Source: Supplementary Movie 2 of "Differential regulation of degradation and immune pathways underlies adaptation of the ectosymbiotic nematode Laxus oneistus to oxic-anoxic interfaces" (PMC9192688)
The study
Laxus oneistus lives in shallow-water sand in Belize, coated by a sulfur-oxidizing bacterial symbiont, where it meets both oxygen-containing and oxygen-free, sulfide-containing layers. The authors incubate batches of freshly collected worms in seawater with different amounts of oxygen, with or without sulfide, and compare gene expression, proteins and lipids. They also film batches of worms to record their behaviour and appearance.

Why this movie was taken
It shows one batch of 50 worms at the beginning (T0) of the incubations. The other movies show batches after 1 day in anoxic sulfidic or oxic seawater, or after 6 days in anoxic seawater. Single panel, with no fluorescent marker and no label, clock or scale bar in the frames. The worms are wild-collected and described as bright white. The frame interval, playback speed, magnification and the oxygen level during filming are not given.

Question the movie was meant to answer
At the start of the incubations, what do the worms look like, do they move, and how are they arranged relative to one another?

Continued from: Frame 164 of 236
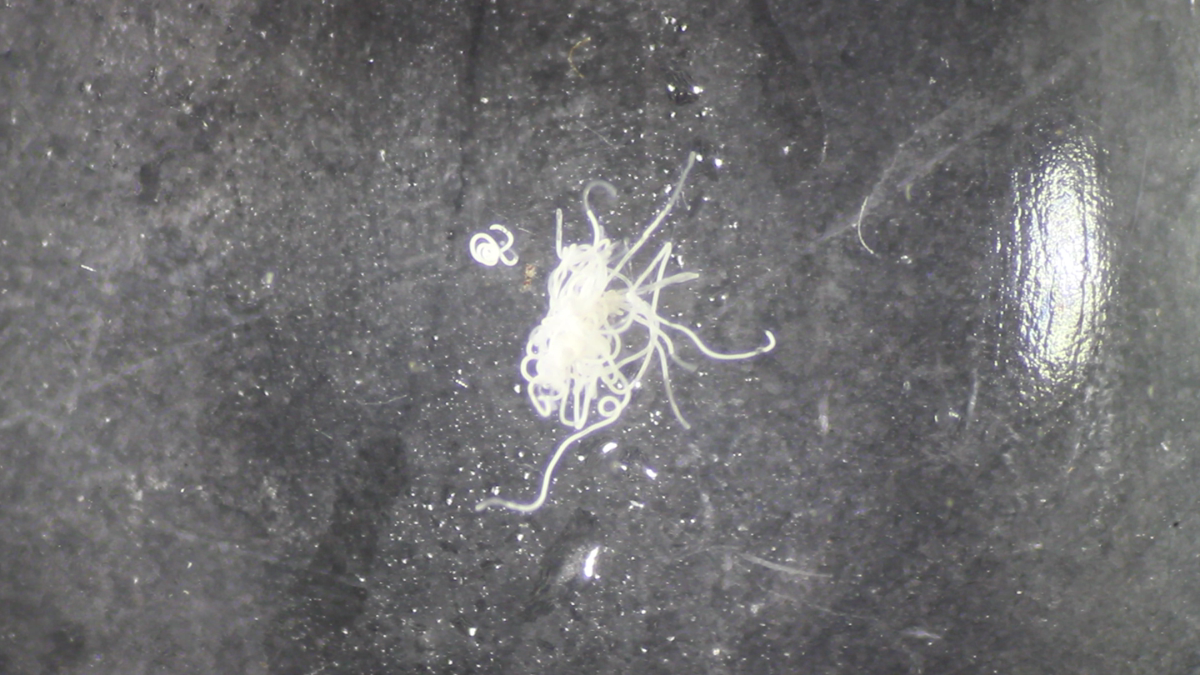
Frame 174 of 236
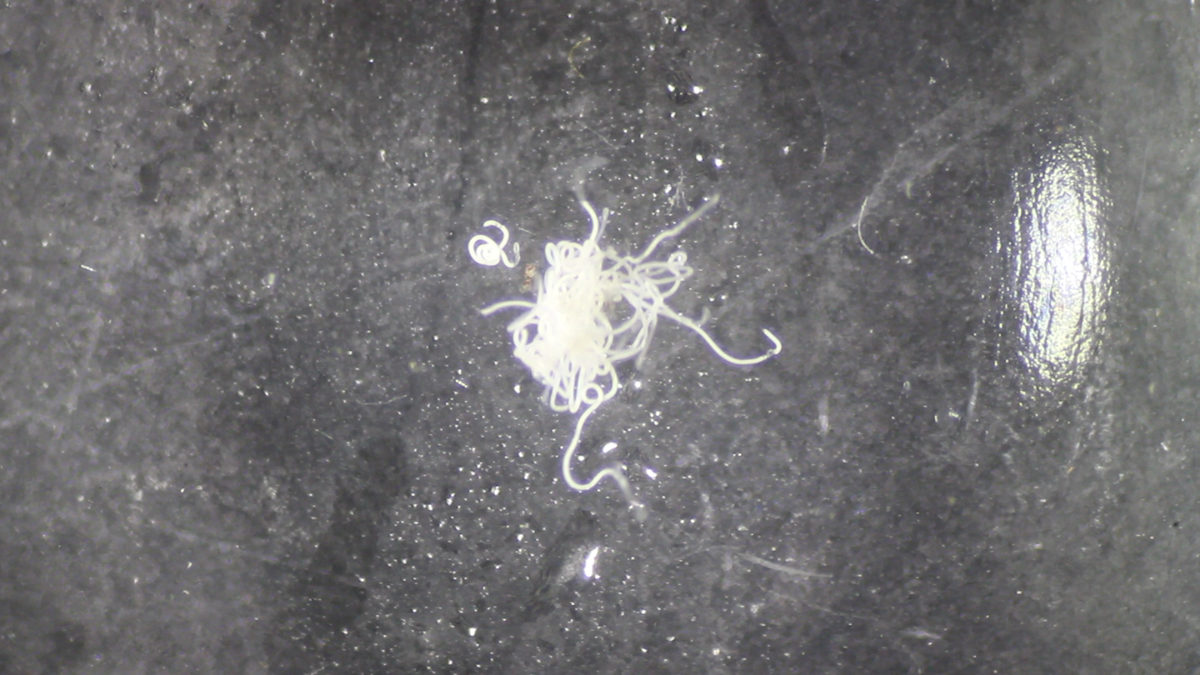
The lower worm reverses the curve of its front portion, probably by switching contraction between dorsal and ventral muscle. Its pale tip blurs as it sweeps from the outsider's side to the opposite side, while the bend behind it deepens into a U. The worm's reach shortens rather than grows, so the stroke turns the body without advancing it. Late in the interval the whole knot begins to slide away from this worm's free end, by about two body widths, and the small ring moves with it. Entangled bodies are therefore mechanically coupled, though which worms supply the push or pull is hidden.

The far flank gathers in: a hanging pale end draws back out of view and two straight ends curl into loops. Above them, a long straight worm becomes wavy and its tip drops closer to the group, consistent with bending plus some backward sliding. In contrast, a new end pushes out quickly on the outsider's side as the stub there blurs and disappears.

The worm with the dark break holds its hook throughout, while the outsider only loosens its coil slightly. Individual control therefore continues within a tangle that no worm leaves.

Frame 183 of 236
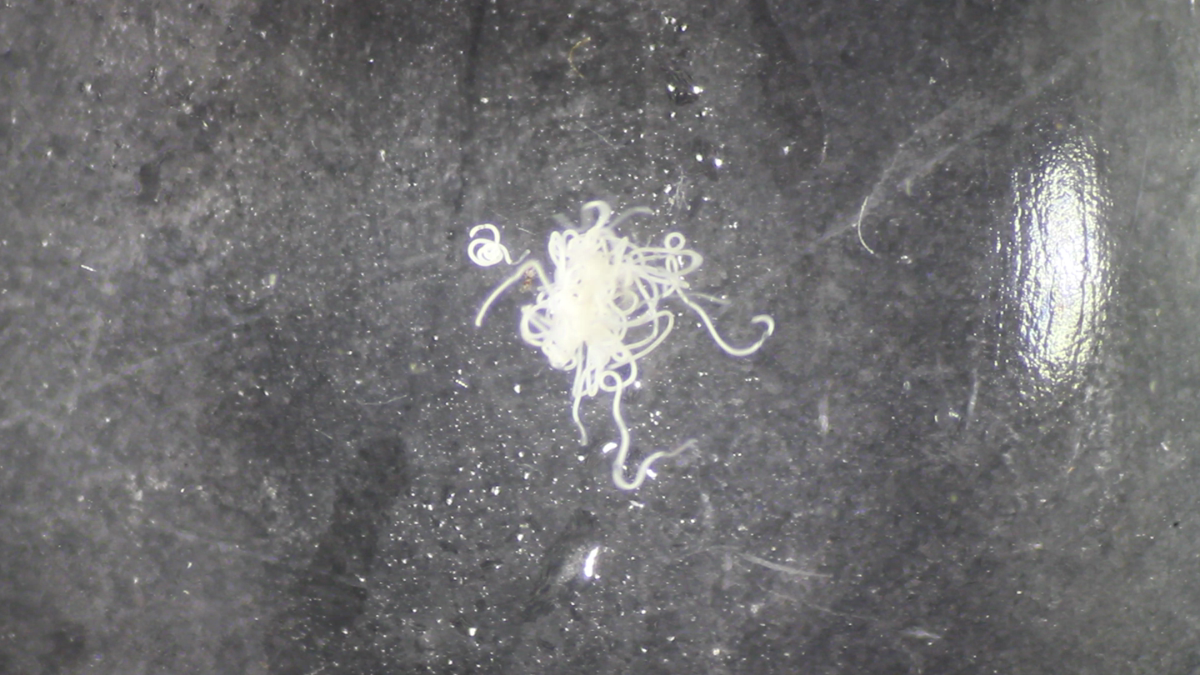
The worms change posture in a linked but not synchronized way, with ends folding in at the top while others reach out below and beside the outsider. The knot as a whole keeps sliding away from the lower worm, by about three more body widths. Because the dish stays still, bodies pushing or pulling within the tangle probably move it, though slight water movement is possible.

The upright worm's pale tip, blurred at first, swings over toward the outsider's side and its body rounds into an arch, probably by one-sided muscle contraction. Behind it, the long wavy worm drops and withdraws quickly until its straight reach is gone. At the lower edge, a body pushes out as a loop whose tip then swings free and hangs straight, so this end unfolds rather than simply crawling out headfirst. The lower worm keeps its U-bend but lifts its pale front, showing local control, while its small ring travels with the knot's edge.

Beside the outsider, an end lengthens, then arches steeply near the outsider's pale tip, without resolvable contact or recruitment. The far-flank hook rounds, yet its dark break stays clear at the same distance behind the tip, about six body widths. It thus keeps its place as the body bends, which favours a fixed local feature, such as a coat gap, over a passing shadow.

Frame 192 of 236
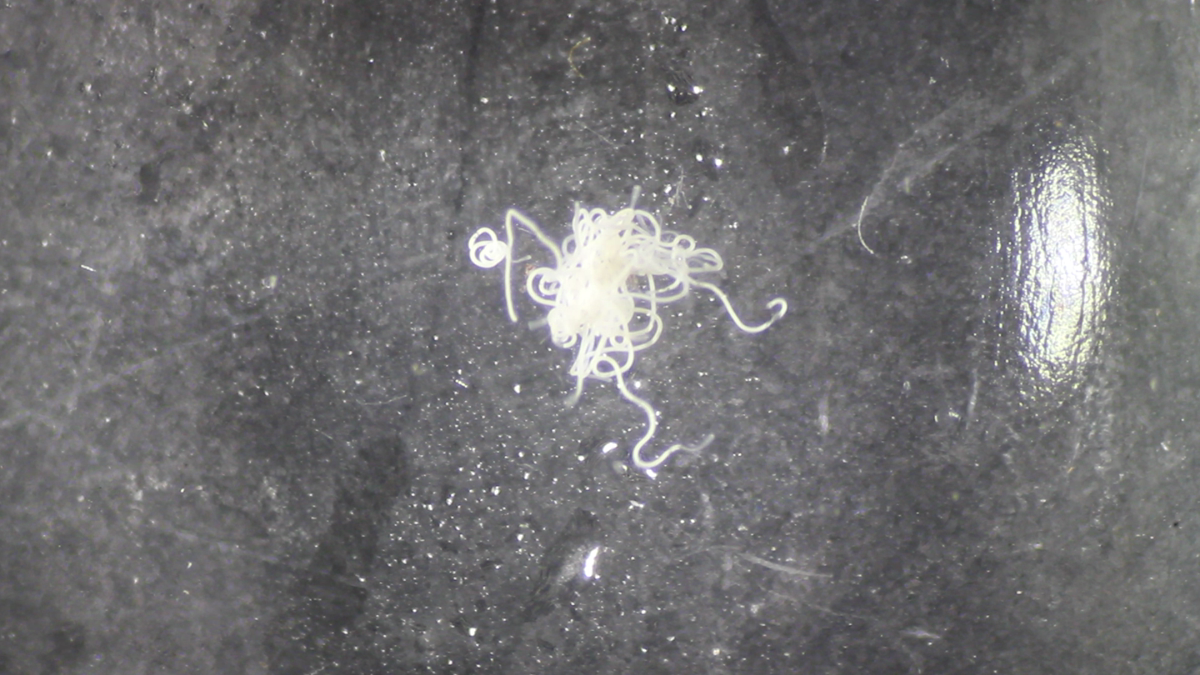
The worms keep reshaping within the knot, with one pushing its mid-body outward while others draw in. Beside the outsider, the arched worm steadily sharpens its bend into an acute angle as more body emerges, yet its free end stays close to the knot and swings to hang straight. This free end is white right to its tip, without the grey stretch that marks a symbiont-free head, so it is probably the tail. Tight bending on one side probably combines with sliding from the tangle. The bent body comes right up to the outsider's coil and seems to cross its thin pale head, but the coil stays put and tightens only slightly, so proximity again fails to recruit it.

The whole knot continues its slide away from the lower worm, by about three more body widths, carrying the small ring along. The lower worm converts its long straight stretch into shallow waves, shortening its reach, while the straight end beside it withdraws by about half. Some of that withdrawal may simply be transport with the knot. The upright worm folds down quickly into the group, and a different end then emerges at the top. The far-flank worm extends slightly but keeps its hook, so posture is still controlled locally.

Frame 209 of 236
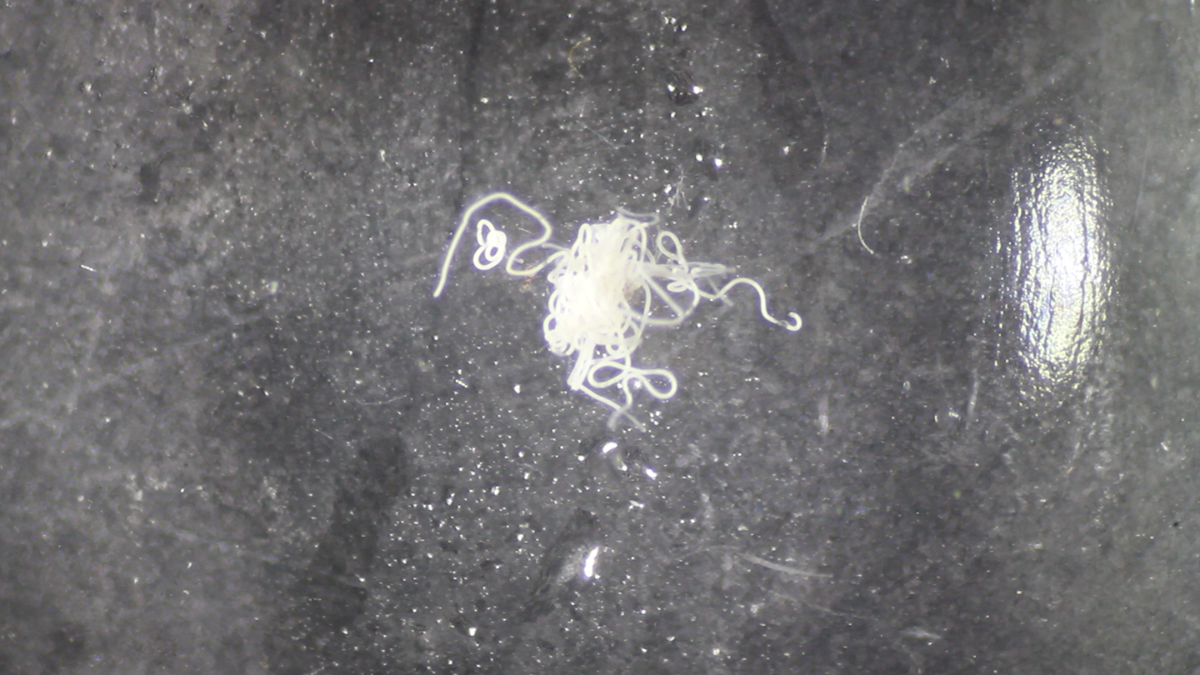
The worm beside the outsider is the strongest mover here. It slides much more body out of the knot while its acute bend opens into a broad arch and a second bend forms near its base. Its leading end is still white to the tip, so it probably emerges tail first, by backward crawling or pushed by neighbours, while its head stays in the tangle. Its free end sweeps across the outsider's coil, slowly at first, then clears it and extends on the far side, so the arch now surrounds the outsider. The outsider is neither dragged nor recruited: its coil loosens into open loops, but its thin pale head keeps protruding toward the knot. A rear wound on itself with the head left free fits the thigmotactic posture known for this species (PMC3294214), so the outsider may be meeting its need for contact with its own body.

The lower worm does the opposite, deepening its shallow waves into S-bends and then into side-by-side loops as its pale tip retracts. Backward sliding plus tighter muscle bending probably explains this. The straight end beside it swings across and lengthens, while the far-flank worm reaches slightly farther with its hook intact. The knot's slide stops and begins to reverse by about two body widths. No worm leaves it.

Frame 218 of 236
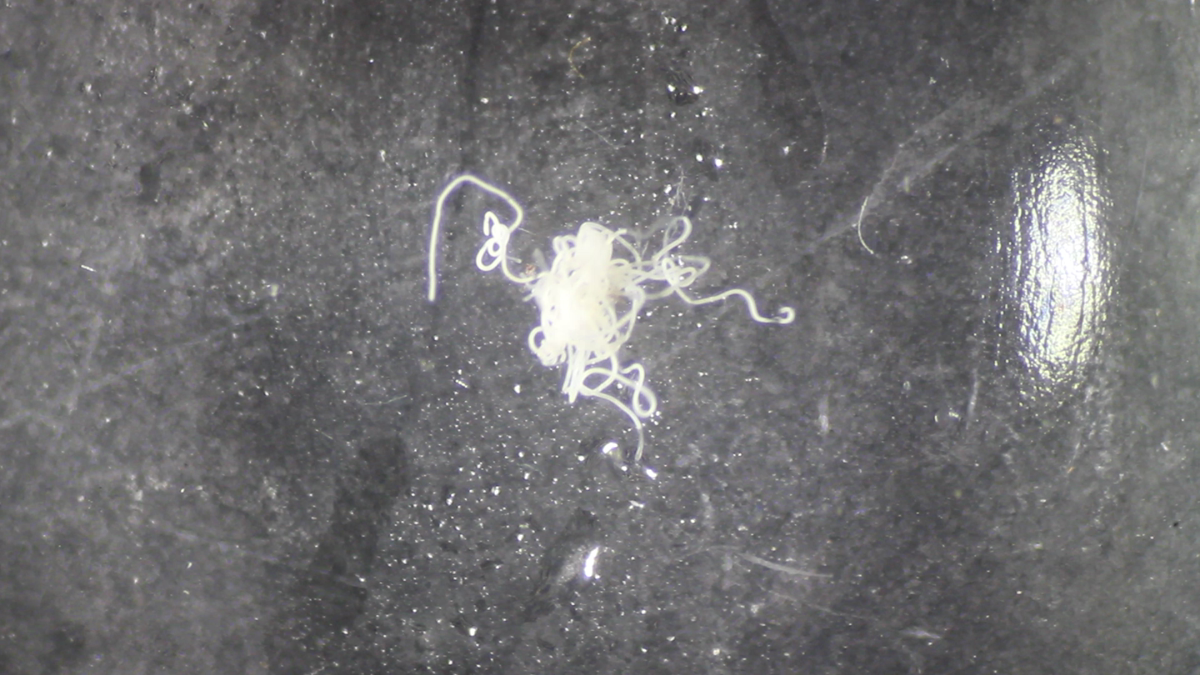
The knot now shifts across the dish toward the outsider by about three body widths, extending the reversal of its earlier slide in another direction. The outsider moves only about one body width and the arched worm's tip stays nearly in place. The arched worm straightens its free part, moves its crest outward and sharpens the bend near its base, with about the same length exposed. Its muscle may be pulling on the entangled front of its body and hauling the group along, although pushing by hidden worms or slight water movement could also contribute; the knot slid before this worm was far extended, so it cannot be the only driver. In entangled blobs of tubificine worms, which are annelids, extended members are likewise thought to pull the rest along (PMC10495593). The narrowing gap to the outsider is therefore not evidence that the outsider is joining. The arched body comes up against, or overlaps, the outsider's coil.

The far-flank worm's hook follows less than the knot does, so more of its body is paid out. The lower worm folds its wide loop into a tighter zigzag, while the thin end beside it steadily lengthens. At the top, a pale end reaches out, then bends over. The worms thus stay individually active while mechanically linked.

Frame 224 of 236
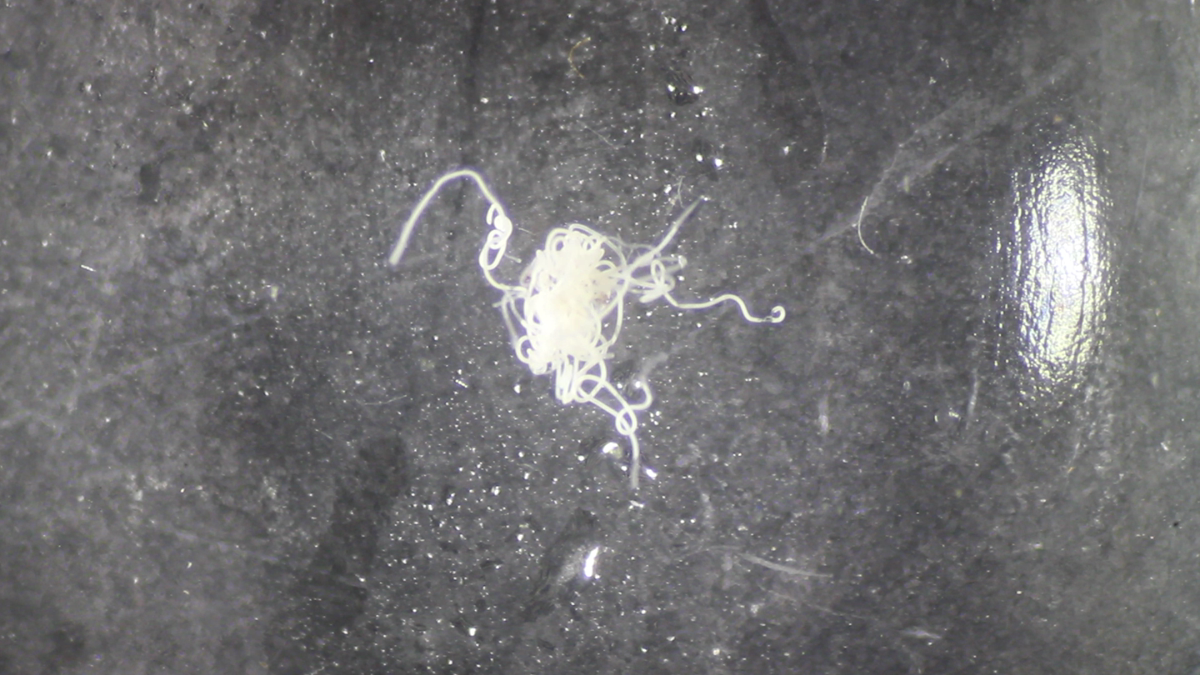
The knot keeps creeping toward the outsider while the arched worm swings its free end outward and opens its arch. The bend relaxes at the crest, probably as muscle on its outer side shortens, and the base straightens between coil and knot. That fits a body under tension hauling its entangled front part, although pushing from within the knot remains possible. The outsider stays in place with its pale head still poking toward the knot, but its open loops narrow into a compact coil lying along the arched worm's body. This could be active coiling after touch or loops drawn tight around a neighbour, so passive snagging now looks more plausible than it did earlier.

On the far flank, a looped end uncurls quickly, then holds straight with its pale tip outward, while the hooked worm keeps its hook and shifts less than the core. The lower worm's zigzag loosens as a pale, blurred tip swings free, and the thin end beside it lengthens steadily, probably by forward sliding.

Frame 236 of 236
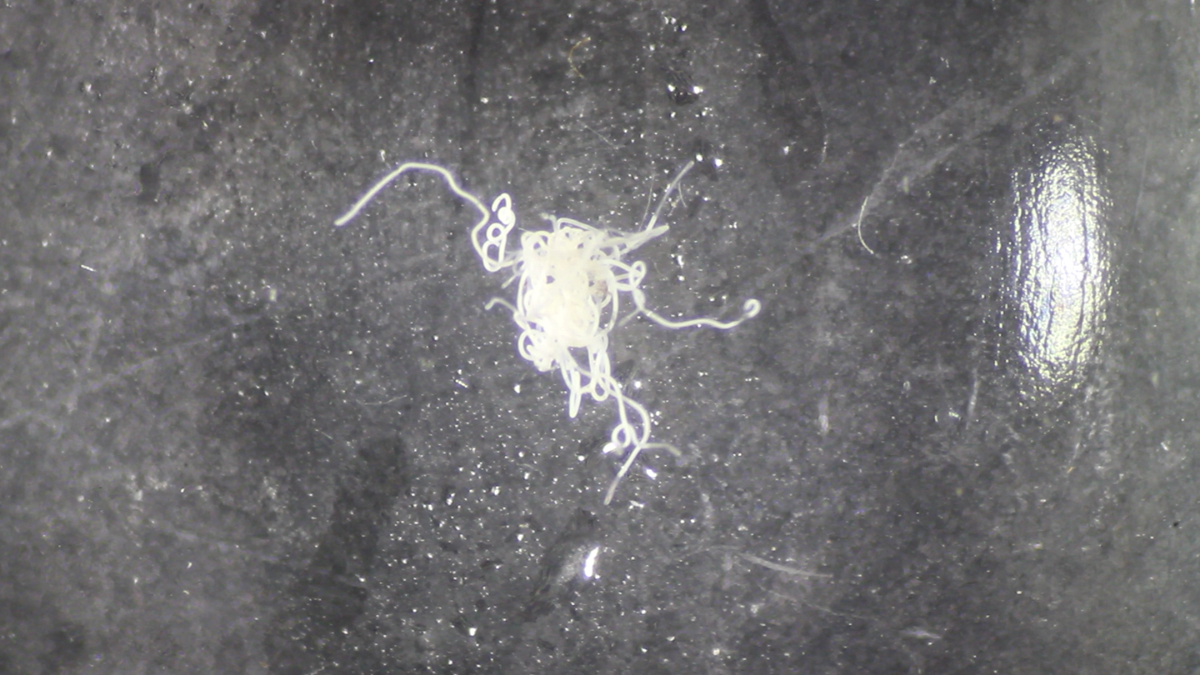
The arched worm reaches farther while its base folds up beside the outsider's coil, so its body probably slides out tail first past the coil as muscle straightens the free part. Its tip advances steadily outward, yet the coil stays in place and its loops reopen slightly. Tight snagging is therefore less likely than the last note suggested, though loose interlinking remains possible. The knot's core still drifts, but more slowly than before.

The lower worms act separately: the hanging end swings across early and then holds, while its neighbour uncurls and extends a pale tip. At the top, one thin end lengthens as another straightens beside it. The hooked worm is drawn inward only late, its hook intact and its dark break still in place.

At T0, then, the worms are white, mobile and mostly knotted together. Muscle function is clearly intact, and no clustered worm leaves. The clustering matches the thigmotaxis described for this species (PMC3294214), but the movie itself cannot separate active aggregation from entanglement, nor show how oxygen affects either.

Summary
Each Laxus oneistus worm bends with longitudinal body-wall muscle working against internal pressure. Its bacterial coat, known from other work to store light-scattering sulfur, probably makes it white; the bare head shows as a translucent grey end. At frame 1 most of the batch forms one knot, with a single coiled worm outside. By frame 11 free ends bend independently, and by frame 26 bodies slide in and out. A lower worm extends in waves, head first, by frame 45, folds into a figure-eight by frame 77 and sweeps out again by frame 144. The knot tightens briefly around frame 61, then reopens. A worm beside the outsider overlaps its coil at about frames 150 to 157 and withdraws by frame 164. The end that emerges there later, probably a tail, arches around the coil by frame 209 and reaches past it by frame 236. The whole knot also travels: it slides about eight body widths away from the lower worm between frames 170 and 196, then turns back and creeps toward the outsider, probably because entangled bodies transmit push and pull. No clustered worm leaves, and the coats stay white throughout. Movement therefore changes posture, reach and the knot's position, while the tangle persists.

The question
At the start of the incubations the worms look bright white, with some paler free ends, and they move actively. Nearly all lie in one tangled cluster; the outsider remains distinct, although a neighbour crosses or interlinks with its coil late on. Frames 1, 61, 144, 192 and 236 show both the appearance and the arrangement, and comparing them reveals the movement. The movie answers all three descriptive parts clearly for this batch, although individuals in the core cannot be counted or followed. It answers only partly how the arrangement arises. The species is reported to curl around itself and others by thigmotaxis when taken from sand, leaving the front end free (PMC3294214), which fits both the knot and the outsider, but handling and passive entanglement remain possible. It cannot show any oxygen effect on its own. In the companion movies the 24-hour oxic batch is also a compact knot and the anoxic sulfidic batch looks looser, but framing and magnification differ.

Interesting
First, the outsider stays separate although neighbours repeatedly approach or overlap it (frames 61, 155, 192 and 209). Its rear stays wound on itself with its head poking out, so it may already satisfy its drive for contact. I am moderately confident that it was not recruited, but not that contact occurred. In the companion oxic movie a coiled outlier is overlapped by the knot and can then no longer be told apart, so joining may need longer contact. Dispersing worms singly and tracking encounters, with live and immobilized partners, would test attraction.

Second, the knot shifts as a unit (frames 170 to 196, then back and toward the outsider by frame 224) while individual ends bend independently. Entangled bodies may transmit force, so a few worms could move many. The shift is clear, but its cause is uncertain; the arched worm may pull in the second phase, yet it was not far extended when the first began. Tracer particles would exclude water flow, and partly immobilized batches would show who pulls.

Third, one worm carries a dark break about six body widths behind its white, probably rear, tip. It keeps its place from at least frame 70 to frame 236, through straight and hooked postures. I am confident that it is a fixed local feature and moderately confident that it is a gap in the symbiont coat; a constriction or unusually clear tissue is possible. Higher-magnification imaging with symbiont-specific FISH would distinguish these.

